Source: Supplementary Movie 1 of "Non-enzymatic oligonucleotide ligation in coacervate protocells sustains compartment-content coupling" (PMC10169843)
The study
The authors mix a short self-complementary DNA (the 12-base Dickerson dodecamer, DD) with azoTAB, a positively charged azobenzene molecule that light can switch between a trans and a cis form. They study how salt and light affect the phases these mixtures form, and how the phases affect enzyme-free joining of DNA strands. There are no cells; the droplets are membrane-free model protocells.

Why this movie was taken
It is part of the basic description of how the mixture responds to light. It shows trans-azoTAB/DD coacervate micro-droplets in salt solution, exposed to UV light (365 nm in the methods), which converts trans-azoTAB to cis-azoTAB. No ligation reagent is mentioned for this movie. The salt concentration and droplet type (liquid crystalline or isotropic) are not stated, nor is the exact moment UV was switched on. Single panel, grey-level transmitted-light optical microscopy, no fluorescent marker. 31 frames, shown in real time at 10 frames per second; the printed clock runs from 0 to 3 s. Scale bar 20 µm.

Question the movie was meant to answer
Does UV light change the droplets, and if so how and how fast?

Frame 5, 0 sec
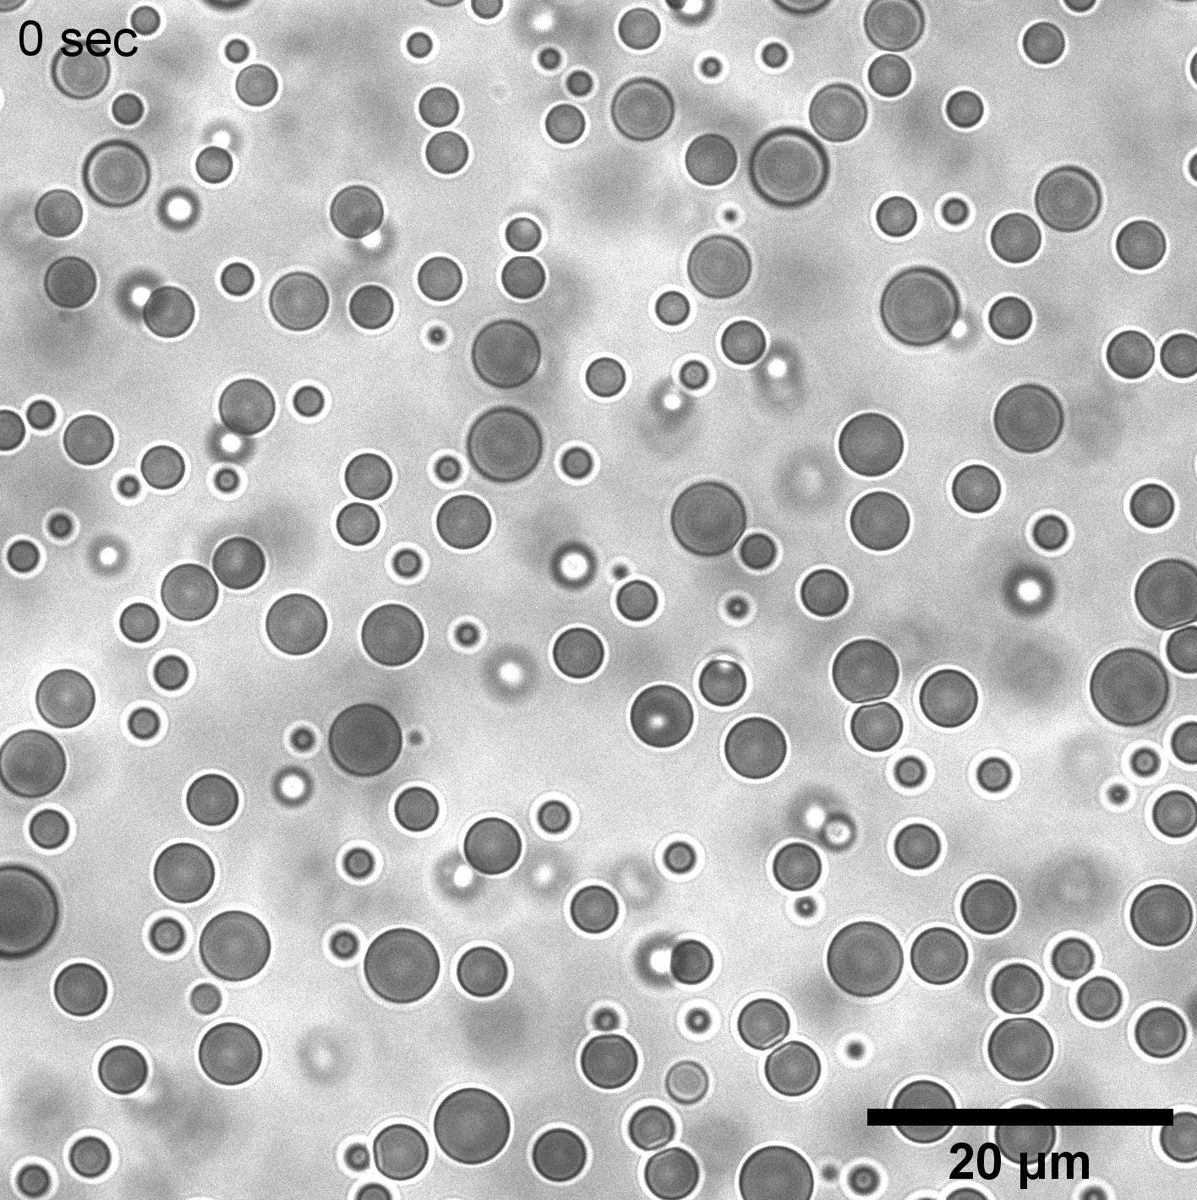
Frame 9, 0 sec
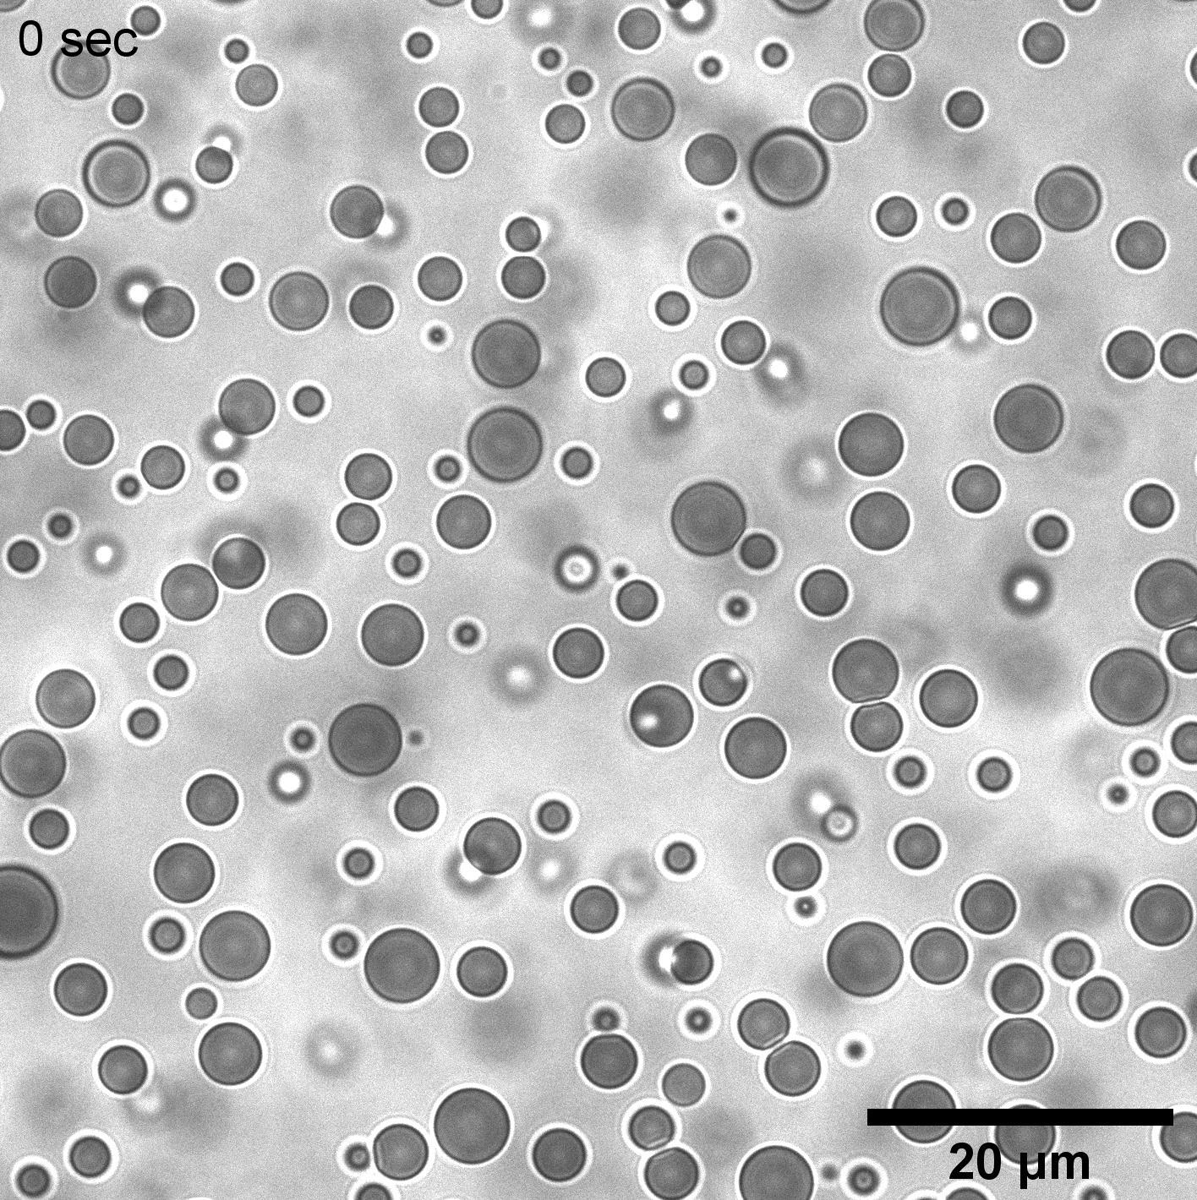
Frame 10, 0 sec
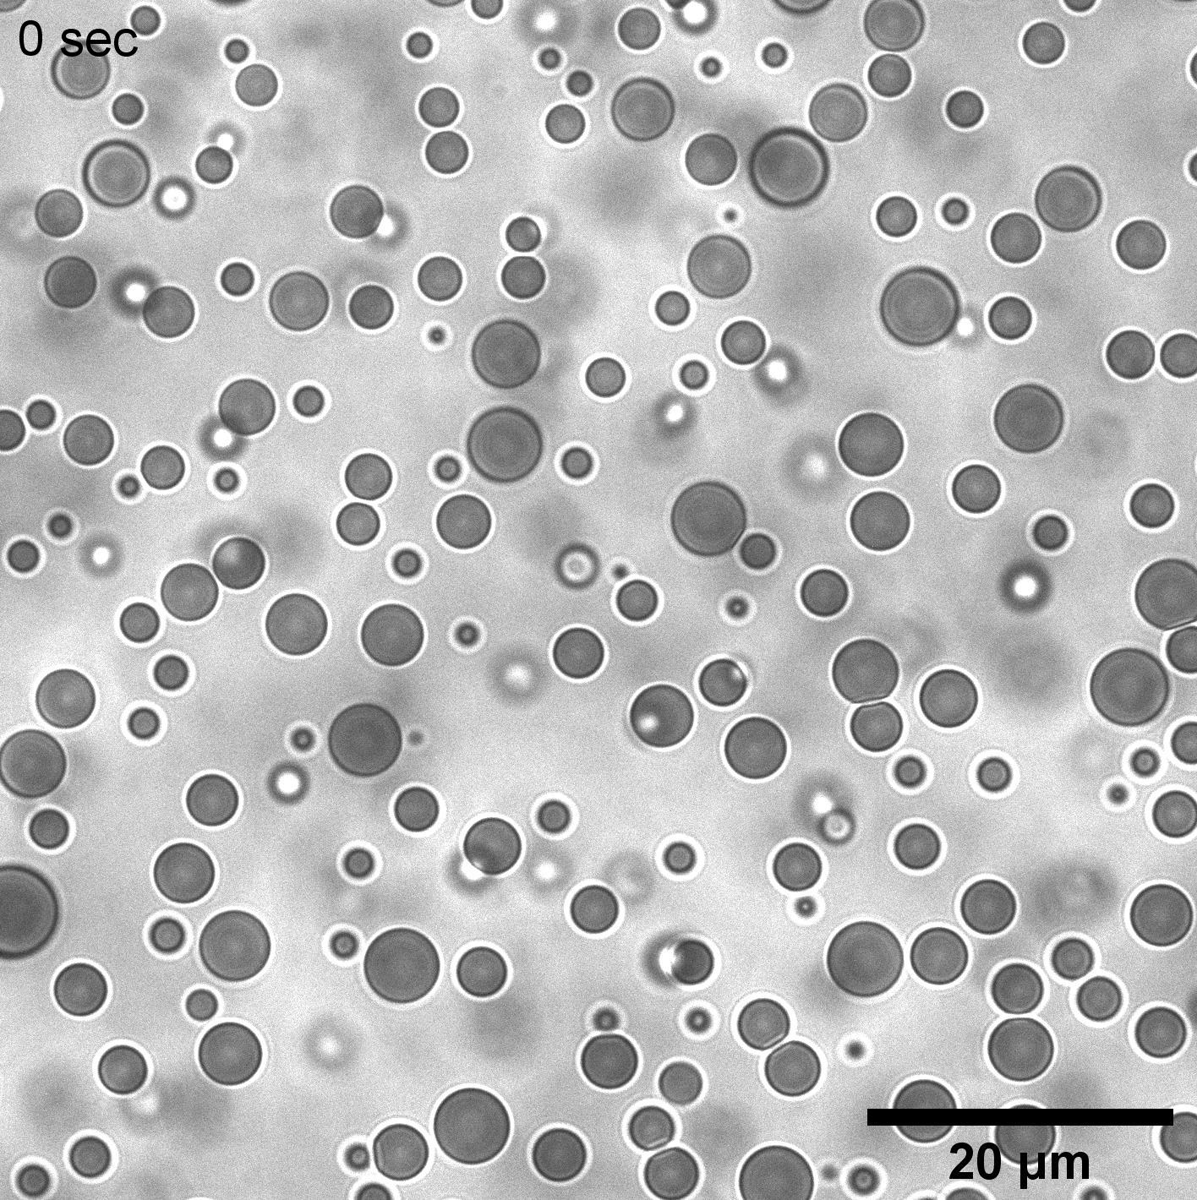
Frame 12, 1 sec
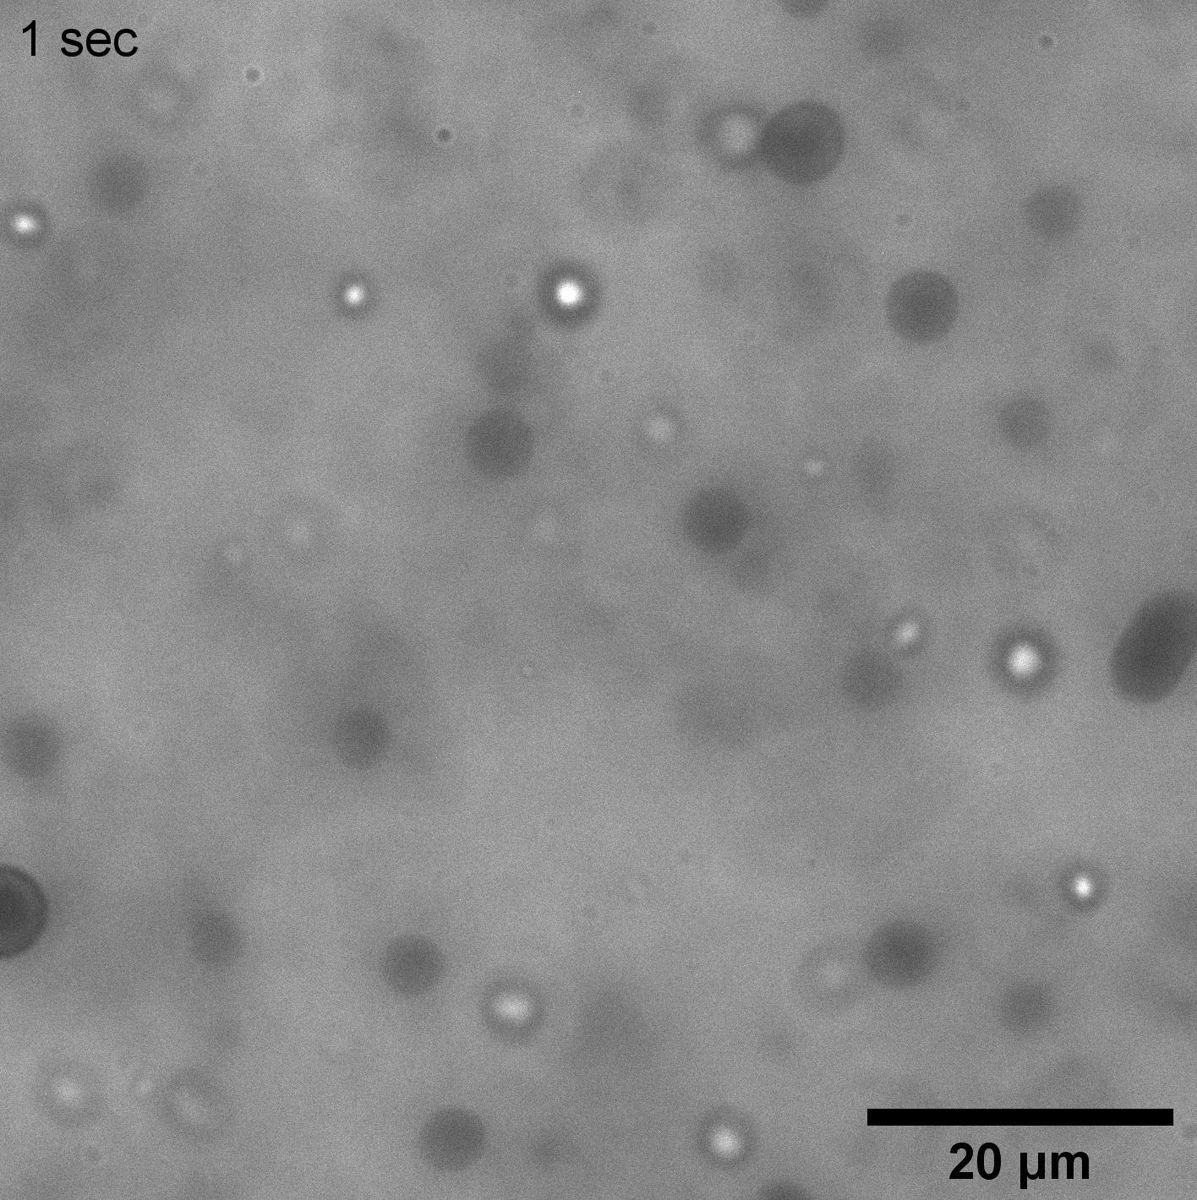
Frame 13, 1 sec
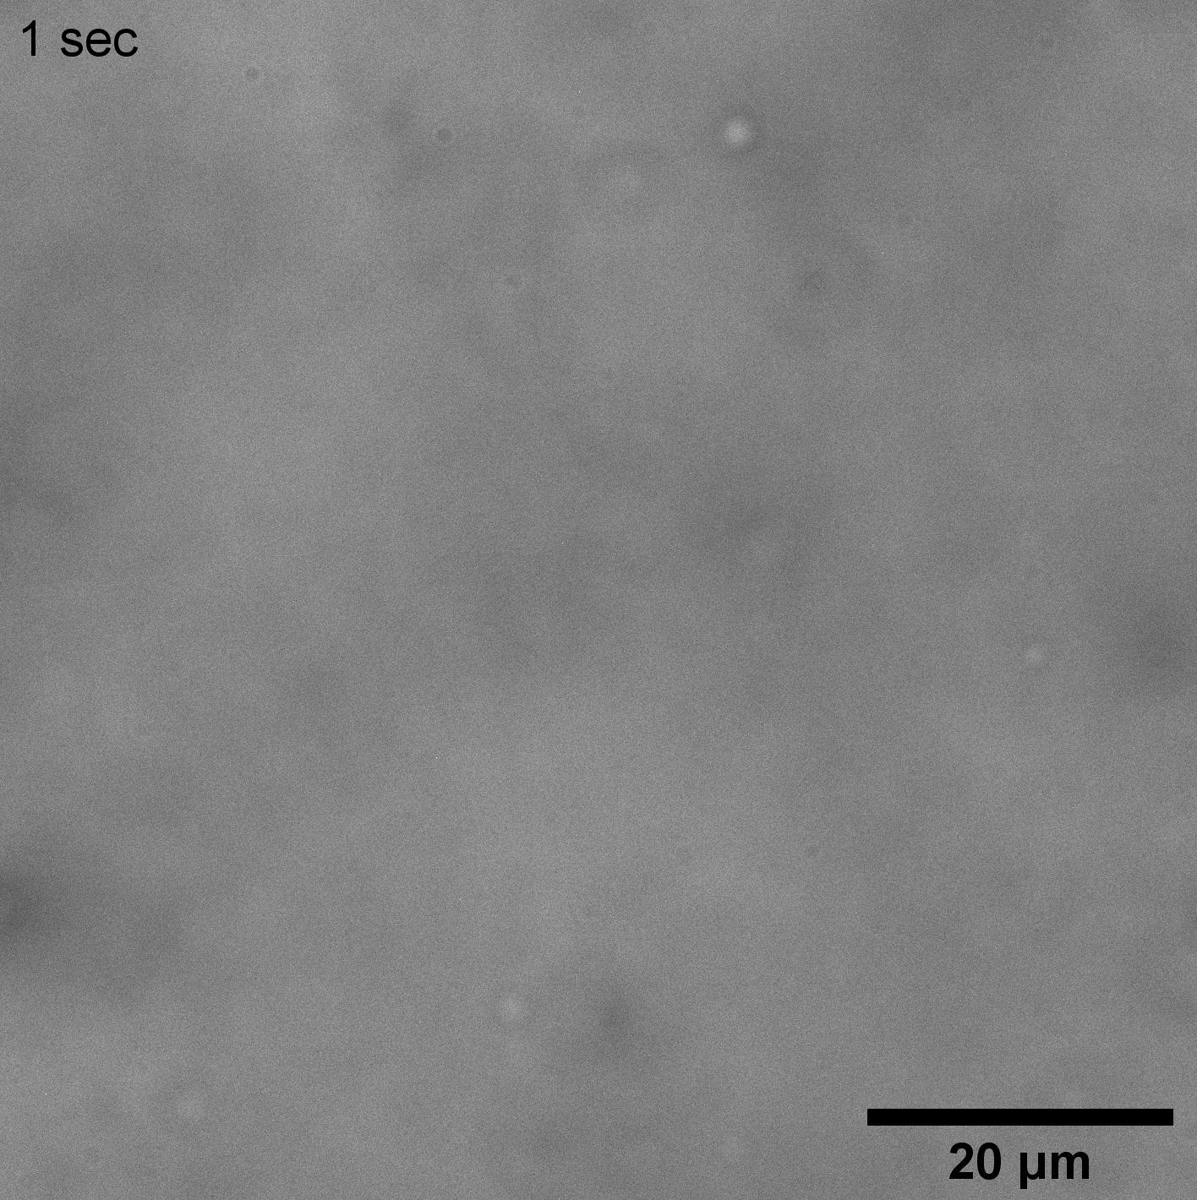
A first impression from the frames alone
Droplets with a visible gap between them come together and fuse as dissolution begins. Seen: fusion is not limited to pairs already pressed together. In the lower right, a large droplet and its smaller right-hand neighbour, nearly still and apart for 1 s, look closer in frame 11 with only a narrow contact line, and frame 12 has one body between their old positions. A small pair nearby, with a gap of a few tenths of a micrometre, shows overlapping outlines in frame 11. Near the bottom edge, a frame 12 survivor has moved about 1 µm toward the former site of its smaller neighbour, close to the volume-weighted centre of the two. Sizes are rough readings from the contact sheets. Inference: shrinking droplets should move apart edge to edge, so something pulls or bridges them. Candidates are Marangoni or diffusiophoretic motion in overlapping clouds of released azoTAB and DNA, brief swelling before shrinkage, or loss of an electrostatic barrier plus release from the glass. Some close neighbours, such as a vertical pair left of centre, seem to stay separate, so it is not universal.

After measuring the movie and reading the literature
UV-lit dissolving DNA droplets shift towards close neighbours
When UV light began to dissolve these DNA droplets in one movie, droplets that had been still moved within about a tenth of a second, and the centres of 16 of 21 close but separate pairs drew nearer; fusion across a gap was not seen directly and is inferred for two pairs.

The question was whether droplets with a visible gap come together and fuse as UV begins to dissolve them. The approach holds up in this movie; fusion across a gap is not seen directly; the cause is untested. Everything rests on one frame interval, and the one other usable movie did not repeat it, though that test was weak.

Before UV the fitted droplets are still: 136 move about 4 nm per frame, far below free diffusion, so they are probably stuck to the glass. UV starts near frame 10. By frame 11 they have shifted by a median 0.16 µm with almost no shared drift.

The shifts have direction. Centres approach in 16 of 21 unique pairs with gaps of 0.33-1.3 µm, against 12 of 21 before UV, and distant random partners give 50 of 101. Alignment with neighbours beats all 5,000 shuffles. A separate segmentation agrees.

Is this motion or lopsided shrinkage? In 24 of 53 close droplets the facing edge moves past its old position, against 9 of 106 lateral and 6 of 53 far edges. That is translation. But 29 of 53 did not advance, and of 27 close pairs the edge gap narrowed in 11 and widened in 16 as droplets shrank. Beyond 1.3 µm, sheltered dissolution could explain the bias. Some pairs, including the vertical one left of centre, did not approach.

The lower-right pair closes 0.44 µm in one frame. Frame 12 has one body between the old sites, 16 px from the volume-weighted centre. A bottom pair leaves a body 6 px from its predicted centre. Fusion is inferred for these two. The 'overlapping outlines' are double exposures of separate and fused states in at least three pairs; their gaps are near optical resolution, so they are probably contact fusion, as in Supplementary Fig. 2.

The best candidate cause is dialytaxis: released material lowers interfacial tension on facing sides and draws droplets together. The nearest paper, PMC11082165, shows this for enzyme-loaded droplets, but none below 25 µm radius swam; these are 1-2.7 µm. What is left as new is a possible light-driven case at small size. Sheltered dissolution, relaxation on the glass, flow from nearby fusions and diffusio-osmosis remain as rivals.

In the source text and figures opened, only dissolution and contact fusion appear; Figs 2-4 were not opened. The deciding test is fast imaging at low UV dose with tracers, comparing pairs with lone droplets.

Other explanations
1. Lopsided dissolution (sheltered facing sides), no motion. FOR: far edges recede most; 29/53 near edges did not advance; cannot be excluded beyond 1.3 µm. AGAINST: 24/53 near edges advance against 9/106 lateral; a 0.44 µm gap closes. A likely contributor; sole cause 0.12.
2. Contact-line or glass relaxation, or flow drawn by nearby fusions. FOR: droplets were still, several neighbours fused in the same frame. AGAINST: glass was PEG-coated. Not tested. 0.15.
3. Light-driven diffusio-osmosis at the glass. FOR: azobenzene surfactant, UV, µm/s. AGAINST: UV expelled particles there and salt slowed the flow. 0.13.
4. Equilibrium attraction or lost charge barrier after release. AGAINST: expected reach in salt is nanometres (established knowledge). Could explain fusion of touching pairs. 0.07.
5. Optical artefact (overlapping halos, changed rim contrast). FOR: small bias already in frame 10. AGAINST: far edges shift too, segmentation agrees, movement visible by eye. 0.06.
6. Brownian motion after release. FOR: perpendicular scatter about 0.1 µm, bulk estimate 0.16 µm per axis. Explains scatter, not bias beyond 5,000 shuffles. Sole cause 0.02.
7. Brief swelling. AGAINST: median radius falls in all four size classes.
Contact fusion is the best reading of the double-image and flat-faced pairs.

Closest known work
Nearest: PMC11082165 (opened by passages), 'Phase-separated droplets swim to their dissolution'. Same: droplets whose products favour dissolution swim toward each other and coalesce; adhesion hides motion. Differs: urease-driven BSA droplets, no swimming below 25 µm radius, minutes rather than about 0.1 s. Left as new: a possible light-triggered, DNA-azobenzene case at 1-2.7 µm radius, mechanism untested.
PMC5093767 (opened by passages): UV and azobenzene surfactant move particles on glass by diffusio-osmosis; solid particles, local spot, expulsion under UV.
PMC6956313 (opened by passages): UV-triggered merging of azobenzene-surfactant-stabilised microdroplets; pulsed laser, opto-mechanical mechanism.
PMC10169843 (source): dissolution and dark contact fusion only.
PMC5386213 and PMC10921405: abstracts only.

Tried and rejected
Common drift: 0.2 px. Random far partner: no bias. Shuffles: below observed. Pre-UV frames 1-8: no bias; frame 9-10 tiny bias, unexplained. Second position measure: agrees. Circle fits on double images are false in frame 11, excluded. Movie 3: no repeat, weak test. Lower-right body at the volume-weighted centre: 16 px off, so not confirmed. Tanaka-type diffusion-coupled attraction: no matching open paper found. Not possible: lone-droplet control, flow tracers, faster frames.

